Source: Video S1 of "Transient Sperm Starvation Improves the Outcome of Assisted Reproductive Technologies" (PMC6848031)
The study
The authors incubate mouse sperm in medium without energy nutrients, then give the nutrients back, and test how this treatment affects sperm movement, fertilization in vitro and embryo development. Some experiments use bovine sperm.

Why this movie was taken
It shows the basic treatment on live sperm, from CD1 mice according to the text. Sperm were first incubated for about 40 min at 37°C and 5% CO2 in F-TYH, a capacitation medium lacking glucose and pyruvate. An aliquot was then placed in a glass-bottom dish and filmed. After 10 s of recording, C-TYH (the same medium with glucose and pyruvate) was added to the dish. Single grey-scale panel with no fluorescent marker described; inverted microscope, 20X objective, stage kept at 37°C. No clock or scale bar is visible in the frames supplied; frame interval and playback speed are not stated.

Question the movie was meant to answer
How do nutrient-deprived sperm behave before and after medium containing glucose and pyruvate is added?

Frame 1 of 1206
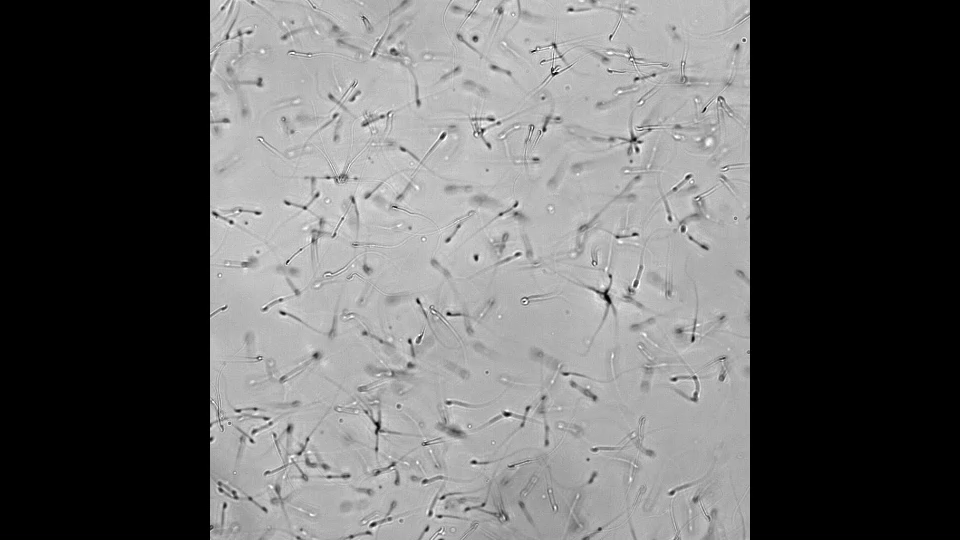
Each cell here is a mouse sperm, a compact head carrying the DNA and driven by a long flagellum. Dynein motors along the axoneme burn ATP to slide microtubules and bend the tail. From other work, mitochondria packed in the midpiece can oxidise pyruvate, while glycolytic enzymes anchored to the fibrous sheath of the principal piece make ATP from glucose close to the motors. Mouse sperm hold little reserve fuel, so about 40 min in F-TYH should run ATP down. The same medium is meant to support capacitation, whose cAMP and kinase signalling also needs ATP. Adding glucose and pyruvate asks whether the stalled cells are dead or only out of fuel, and how they swim once refuelled.

For now the sperm are in the deprived state. Many midpieces and tails are traced crisply, often straight or gently curved, as expected if beating is weak or absent, though one still cannot establish immobility and a short exposure could also freeze a beat. Cells lie at many depths, so the blurred ones are probably out of focus rather than moving. Several sperm meet in star-shaped groups, probably agglutinated, and a few have sharply bent flagella, which may be arrested bends or damage.

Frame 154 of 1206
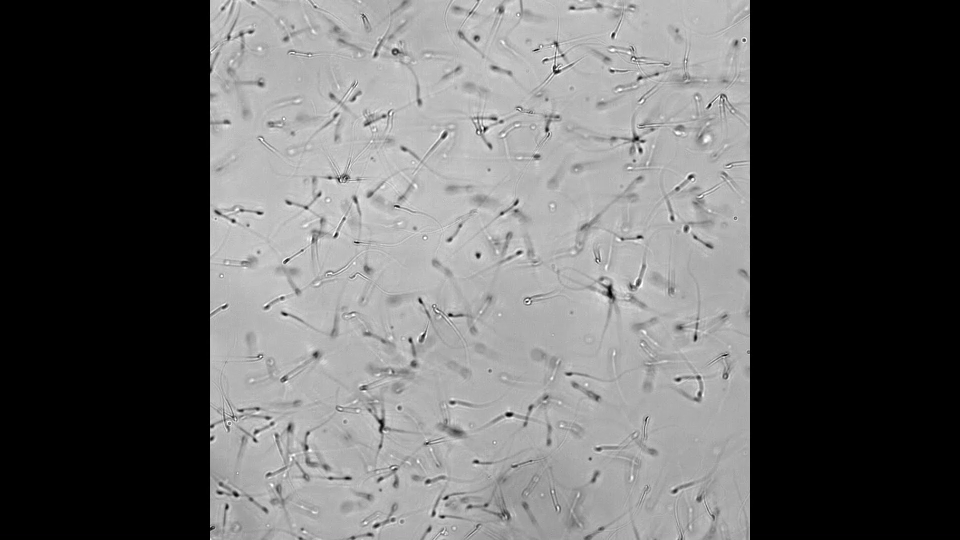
Most sperm are stalled. Cell after cell keeps its place and its flagellar curve through the interval, apart from a small drift shared by the whole field. Frame 1 could have caught beating tails in a short exposure, but held shapes over this many frames mean that most axonemes are not bending. The blurred cells also stay put, which supports the out-of-focus reading. This fits dynein short of ATP, although stillness alone cannot separate fuel shortage from death.

The arrest is incomplete. The large agglutinate right of centre rearranges, its heads and midpieces shifting and a flagellum swinging into a wide loop. Among the upper-middle cells, one sperm present from the start bends its head end to one side and then the other and creeps forward about a midpiece length, while its neighbours barely move. It is therefore swimming on a very slow beat rather than being carried by flow. These sperm probably retain some ATP, perhaps from residual internal fuel. The field shows no surge of fluid or general revival, so C-TYH has probably not yet reached these cells.

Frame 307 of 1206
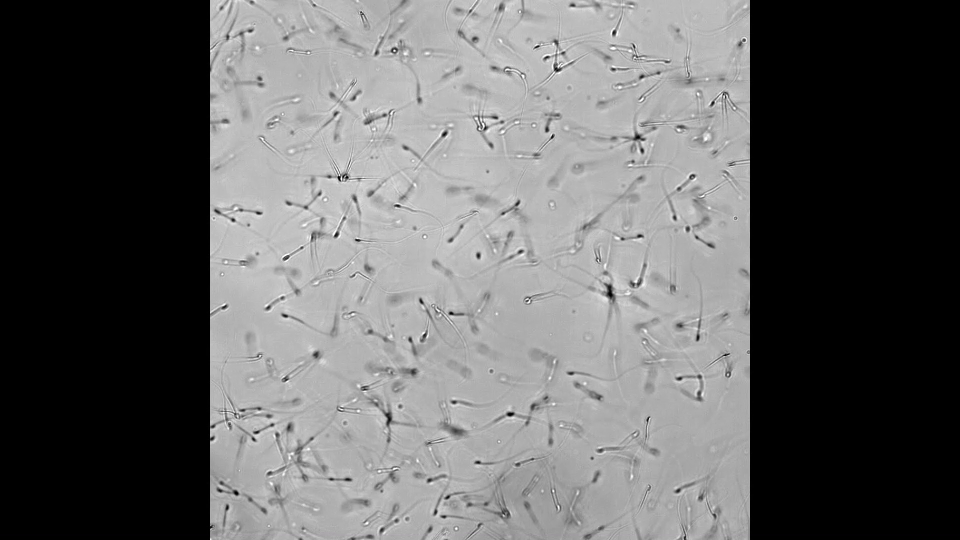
Most sperm remain stalled: the same heads, midpieces and bent tails hold their positions and shapes throughout, so their axonemes are still not producing a visible beat. No wave of revival appears, so glucose and pyruvate have either not arrived or not yet acted.

A minority still do mechanical work. In the agglutinate right of centre, the wide flagellar loop has disappeared while its heads stay together, which argues for a tail that bends and relaxes rather than one locked in a curve. In the lower-left agglutinate, the midpiece hanging below the joined heads swings to one side and back while adjacent sperm hold still. Near the lower-left edge, one member of a small group folds its midpiece and reopens it by about mid-interval. In the upper-middle, the sperm already active in the last interval curves one way, then the other, and now lies sharply curved about two midpiece lengths beyond where it began this interval. A full swing of its head takes roughly 60 frames, far too slow for vigorous swimming. Such local movement fits uneven ATP depletion among cells better than bulk flow, and leaves open whether the still majority are viable.

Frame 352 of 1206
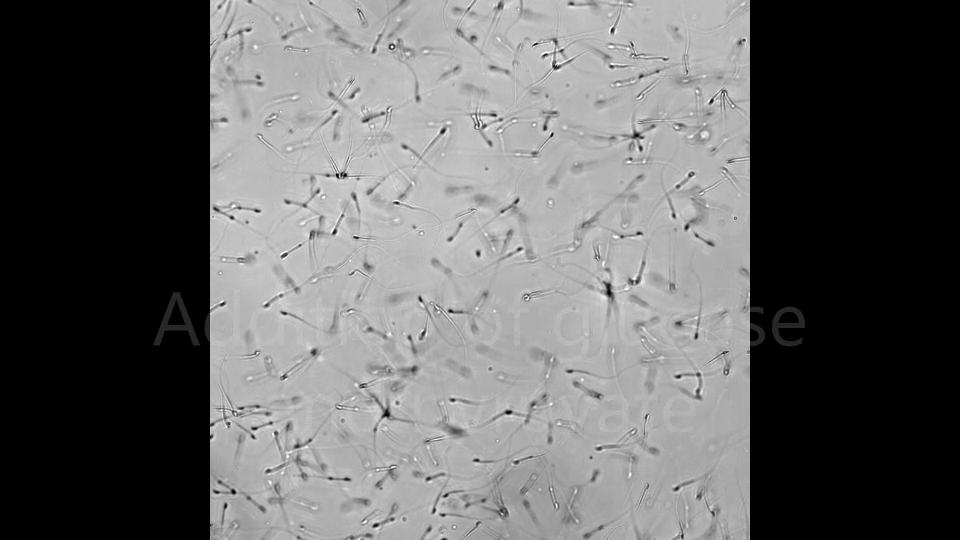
The sperm are still in the starved state, and this is probably the end of the baseline: a caption announcing the addition of glucose and pyruvate is only starting to fade in. Nearly every head, midpiece and bent flagellum keeps its shape and its place relative to neighbours, so most axonemes remain arrested.

A few cells still move. The sharply curved sperm in the upper-middle straightens, bends the opposite way and straightens again as it edges past still neighbours and fades from sharp focus, so it is completing slow beat cycles of its own rather than being carried by flow. In the lower-left agglutinate, one flagellum bends again around the joined heads and now curves away below. These cells probably keep enough ATP for dynein to work, though too little for a fast beat. Any general revival must now be judged against this small motile minority.

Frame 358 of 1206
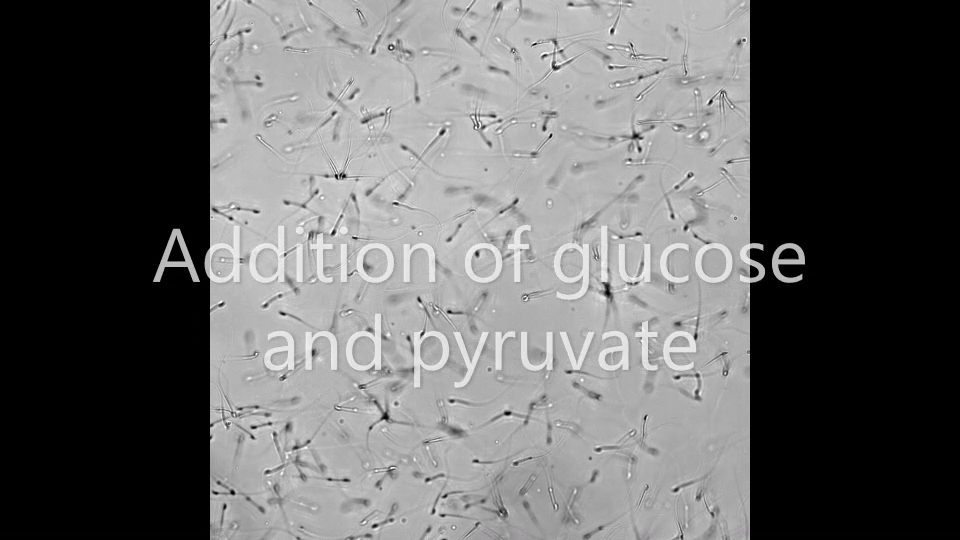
Refuelling is now announced, but the sperm have not visibly responded. Wherever cells can be seen around the caption, heads, midpieces and bent flagella keep their shapes and relative positions apart from a very small common shift, so most axonemes remain arrested. The lack of disruption also suggests that no strong flow from added C-TYH has reached this field; the caption marks the step in the edited movie and need not mark the moment nutrients arrive at the cells.

The motile minority persists. In the lower-left agglutinate, the midpiece that curved below the joined heads continues to bend outward. In the upper-middle, the slowly swimming sperm begins its next bend, its head tipping to one side and sharpening among still neighbours. Such activity was present before the caption, so it is probably residual motility rather than rescue. Over so few frames, this stillness says nothing yet about viability: glucose and pyruvate must first reach the cells, enter them and be converted to ATP before dynein can restart.

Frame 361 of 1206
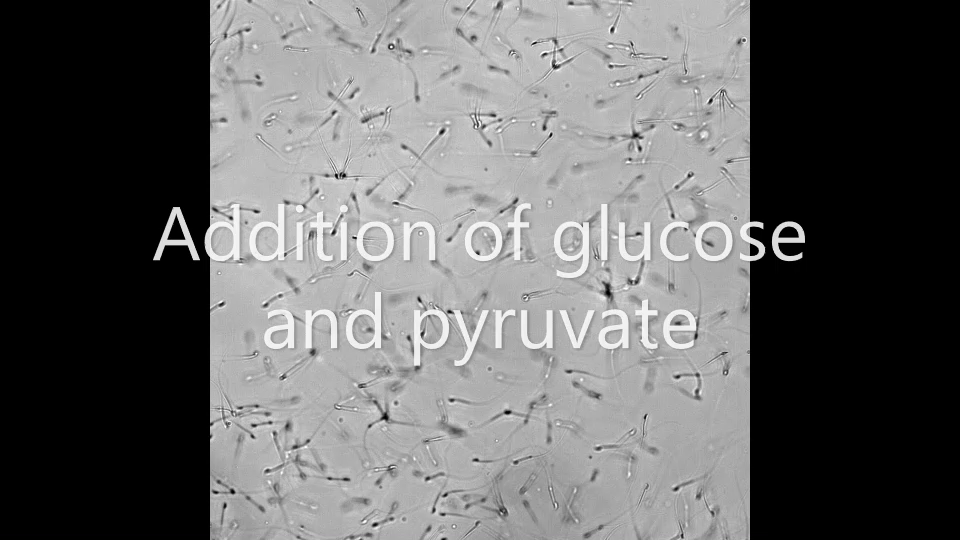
The sperm remain in the starved, mostly arrested state, and nothing yet points to rescue. Heads, midpieces and bent tails keep their shapes and positions wherever they can be compared. Several sperm near mid-field seem new only because the caption has moved off them.

Two exceptions carry on what they were doing. The slowly swimming upper-middle sperm folds its midpiece into a hook beside still neighbours, the next bend in its slow beat. In the lower-left agglutinate, the midpiece below the joined heads swings slightly farther out. Both were active before the caption, so they belong with the residual motile minority rather than with revived cells.

No flow disturbs the field, so C-TYH may not have reached these cells. Three frames are also too few to separate delayed delivery from the time needed to take up glucose and pyruvate and rebuild ATP, or from permanent loss of motility.

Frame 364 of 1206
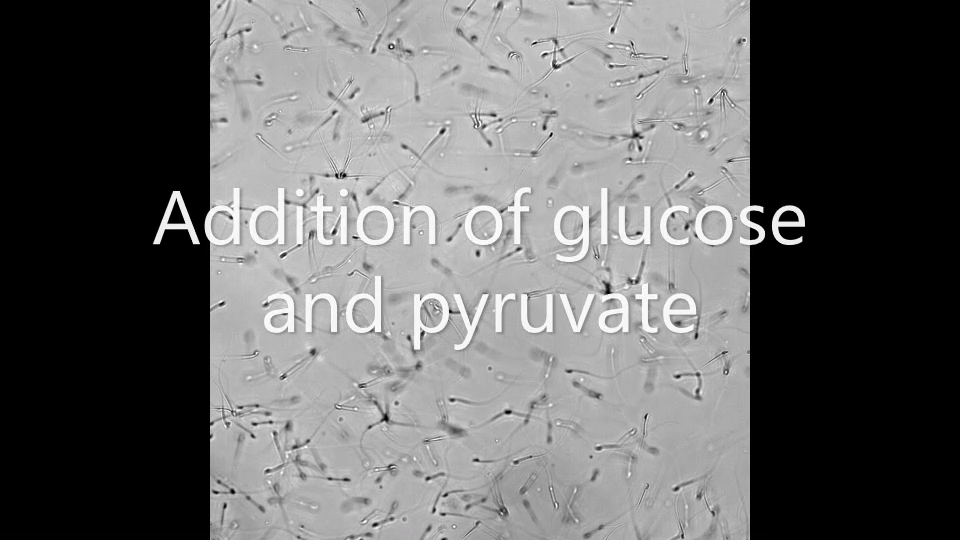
The sperm are still in the starved, mostly arrested state, with no sign of rescue. Heads, midpieces and bent tails between and around the caption lines keep their shapes and spacing, and the lower-left agglutinate and the star-shaped group beside it hold their arrangement. Cells that seem to appear or vanish near mid-field are only being uncovered or hidden as the caption moves.

The upper-middle sperm with the hooked midpiece is again the clearest exception: its hook has deepened and the bend has spread toward the tail while its neighbours stay still. A bend growing from the head end backward is what dynein-driven sliding along the axoneme would produce, but this cell has been beating slowly all along, so it is not evidence of refuelling.

With no flow disturbing the field, C-TYH has probably not reached these cells, and three more frames of stillness add little about whether the arrested majority can recover.

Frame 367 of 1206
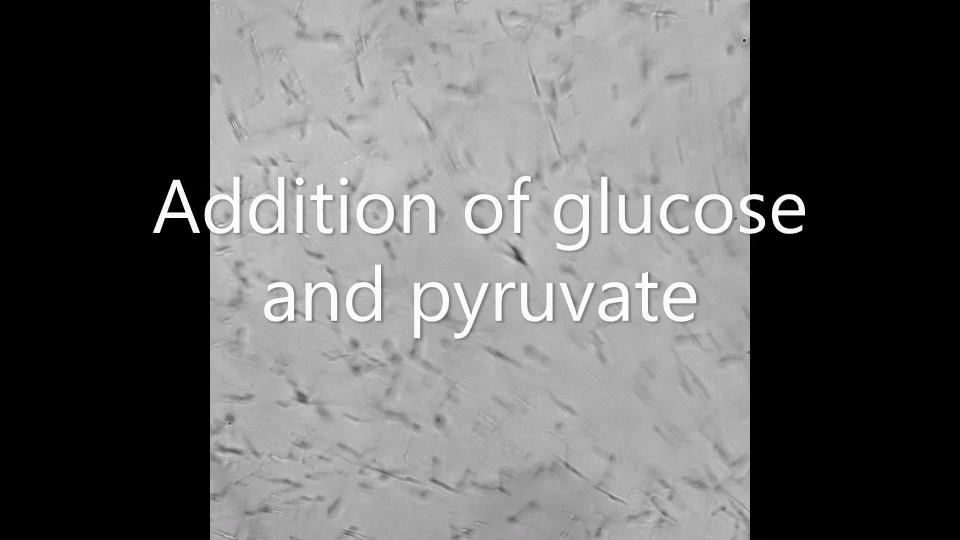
The added C-TYH has probably just reached this field, and its flow is sweeping the sperm along. Between one frame and the next or two, every cell and agglutinate leaves its place. Heads and midpieces now appear as faint, smeared and sometimes doubled streaks, many sharing a slanted direction through mid-field and lying flatter near the bottom. A few specks at the edge stay sharp and fixed, so a general loss of image quality is unlikely, although an edit in the movie could contribute to the abruptness.

This is transport, not rescue. Restarted dynein would bend flagella cell by cell and send sperm in different directions, whereas this displacement is field-wide and nearly simultaneous. The ease of displacement suggests that most stalled sperm were only loosely held or suspended. It also supports the earlier view that nutrients had not yet arrived. Because the original cells can no longer be followed, any recovery must now be judged across the population once the flow settles.

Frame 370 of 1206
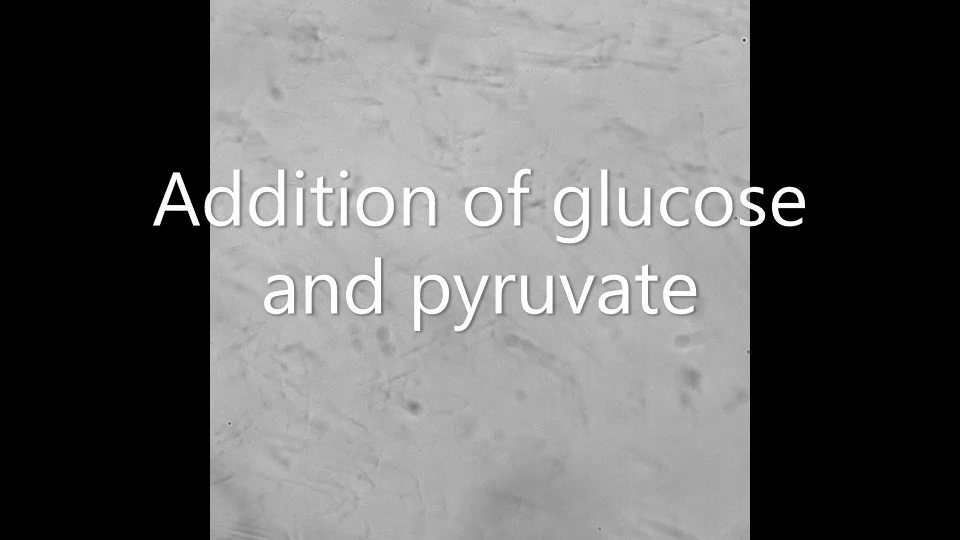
The sperm are still being carried by the fluid that C-TYH addition probably set moving, and the mixing has become more thorough. Almost none of the smeared cells from three frames ago can be matched now. The streaks have turned from steep to nearly level near the top of the field, stay slanted in places lower down and curve at lower left, as expected of swirling flow rather than a single steady stream.

Most heads and tails have also become paler and more diffuse. The sperm are probably being lifted out of the focal plane and blurred by their speed, perhaps with some dilution; fading here does not mean loss of cells. The fixed specks probably lie in the optical path, so they cannot rule out a focus shift in the dish, as the last note implied.

Mixing should bring glucose and pyruvate to the cells quickly, but no flagellar beat can be separated from transport yet, so ATP recovery remains untested.

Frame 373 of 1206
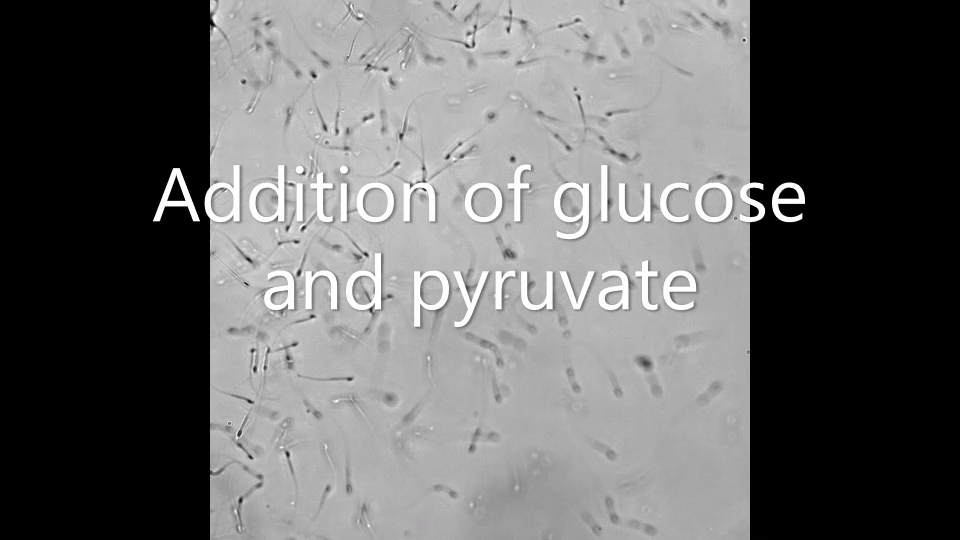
The sperm are back in focus and nearly at rest, so the flow that followed C-TYH addition has largely subsided here, or the movie has been cut to a later moment. Smeared cells give way within about two frames to distinct heads, midpieces and thin tails, which then barely shift over the next frame. So abrupt a stop makes an edit plausible, and the time since addition is uncertain.

This is a redistributed population. The earlier agglutinates cannot be identified, and sperm are now dense and sharp toward the upper left but sparse and blurred toward the lower right. Mixing probably moved cells sideways and to different depths. Many heads lie below their midpieces, possibly alignment left by the flow; active steering against flow would require beating, which is not yet demonstrated.

Glucose and pyruvate have probably reached these cells, but crisp tails could mean continued arrest or a beat frozen by short exposure. Rescue can now be tested by whether individual flagella change shape.

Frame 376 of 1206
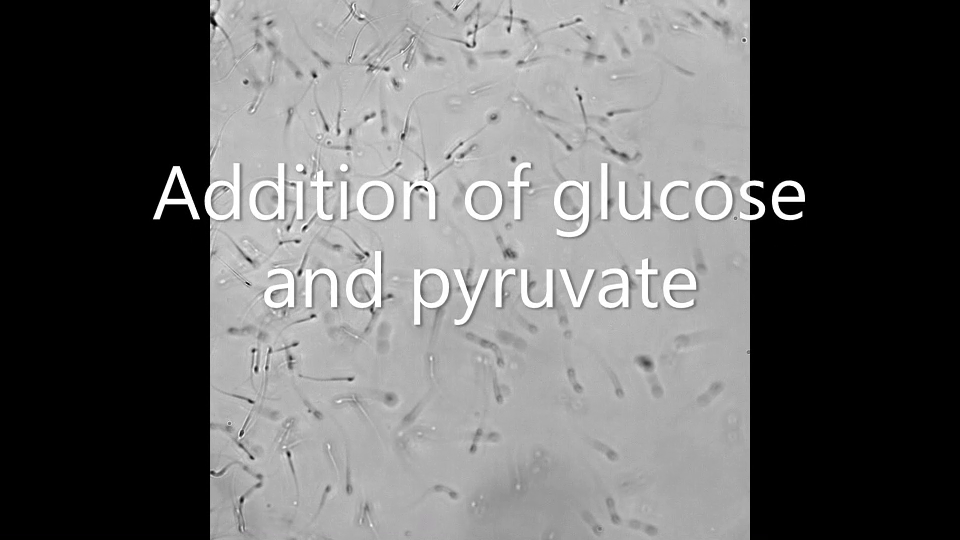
Most sperm are still arrested just after the flow of added medium. In the dense upper-left population and among the sparser, out-of-focus cells toward the lower right, heads, midpieces and visible tails keep their shapes and spacing, so the crisp tails noted at frame 373 are less likely to be beats frozen by a short exposure. A slow or weak beat could still escape so brief a comparison.

What movement there is amounts to a slight displacement, with some cells shifting a little more than others. This is probably fluid settling at different depths after mixing, since a sperm driving itself should also change its flagellar bend. No individual can yet be called rescued.

Even if glucose and pyruvate now surround these cells, ATP must be rebuilt before dynein can restart, so continued stillness this early does not argue against recovery.

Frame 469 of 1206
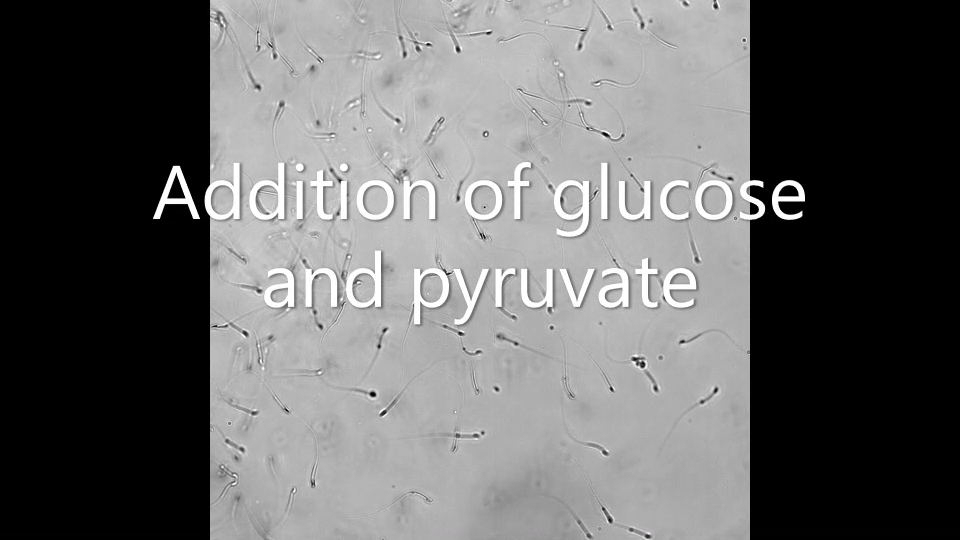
Most sperm are still arrested, but a few are bending. Cells that can be followed, such as the crossed pair below mid-field and the hooked sperm in the upper right, keep their shapes, so beating has not restarted in most cells. In a pair lying side by side below mid-field, the left sperm swings its head outward soon after the flow stops, then folds toward the other side, straightens and swings out again, while its partner keeps its bend. One member of the pair near the lower-right edge also straightens a bent midpiece. Opposite bends beside still partners mean dynein is working in these axonemes. The first swing came so soon after the flow that this cell may belong to the residual motile minority rather than be rescued, and its beat is about as slow.

The focal plane has been adjusted: lower-right sperm sharpen to reveal long, smoothly curved flagella, while many upper-left cells blur. These changes, including the brief brightening of heads, are not physiological responses.

Many cells drift slowly, more in the upper field than in the lower right. Because their shapes largely persist, residual flow or settling is likelier than swimming. The continued arrest of the majority is compatible with a lag while glucose and pyruvate are taken up and ATP rebuilt for dynein.

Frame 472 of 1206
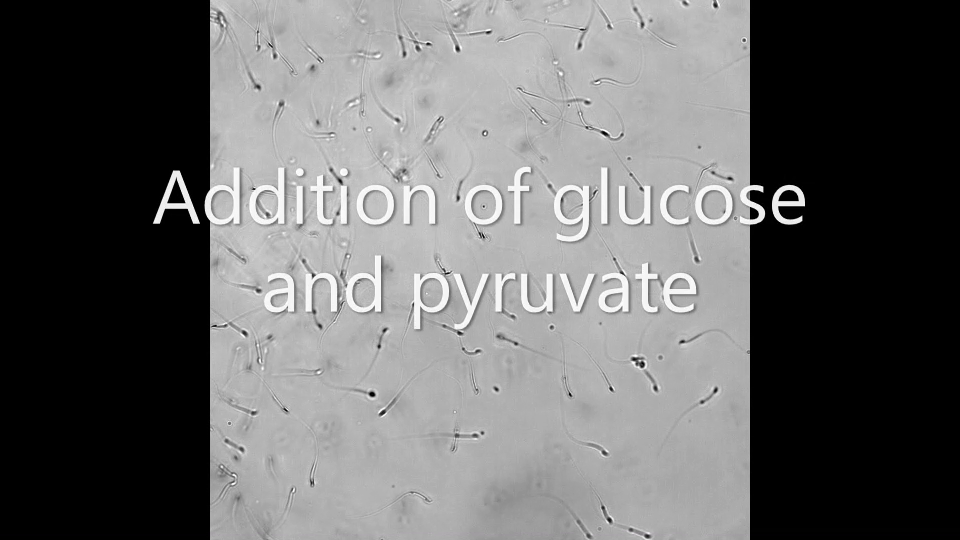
Most sperm remain arrested, and nothing yet points to a general rescue. Wherever the caption leaves them visible, heads, midpieces and long curved flagella hold their shapes and neighbours. The hooked sperm in the upper right and the crossed pair below mid-field keep the same bends, and the left sperm of the side-by-side pair pauses near the end of its outward swing. Only one cell of the lower-right pair changes visibly: its midpiece, just straightened, starts to bend again while its partner stays straight. The caption is starting to fade and shift, which accounts for cells near mid-field being covered or uncovered.

Almost no displacement can be seen over these three frames, so any remaining flow around the cells is slow. Tails held this steadily argue against vigorous beating in most cells, although three frames would catch only a small part of a slow beat. Glucose and pyruvate have probably reached these sperm, but this brief stillness cannot tell whether they are still rebuilding ATP for dynein or have lost motility for good.

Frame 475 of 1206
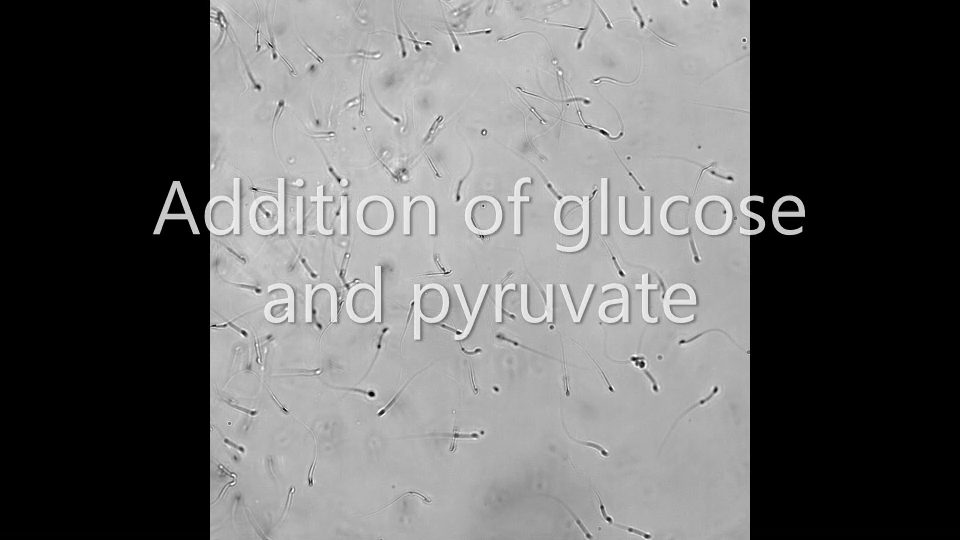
Most sperm are still arrested, while the few already bending go on. Below mid-field, in the pair of sperm lying side by side, the left one swings its head back from its outward position and its midpiece turns from slanted to nearly upright, while its partner, a few head-lengths away, keeps the same position and bend. Drift should have carried both cells together, and this cell has bent both ways since the flow stopped, so this is probably the return stroke of a slow beat driven by dynein. In the lower-right pair, one cell's midpiece bends a little further while the other stays straight. A slight head shift in a long-tailed sperm at lower left is too small to interpret.

The hooked sperm in the upper right and the crossed pair still hold their shapes. Two slow movers are not yet rescue, because a motile minority with similarly slow beats existed before C-TYH was added. Spreading to cells seen arrested after the addition would point to ATP being rebuilt from glucose and pyruvate.

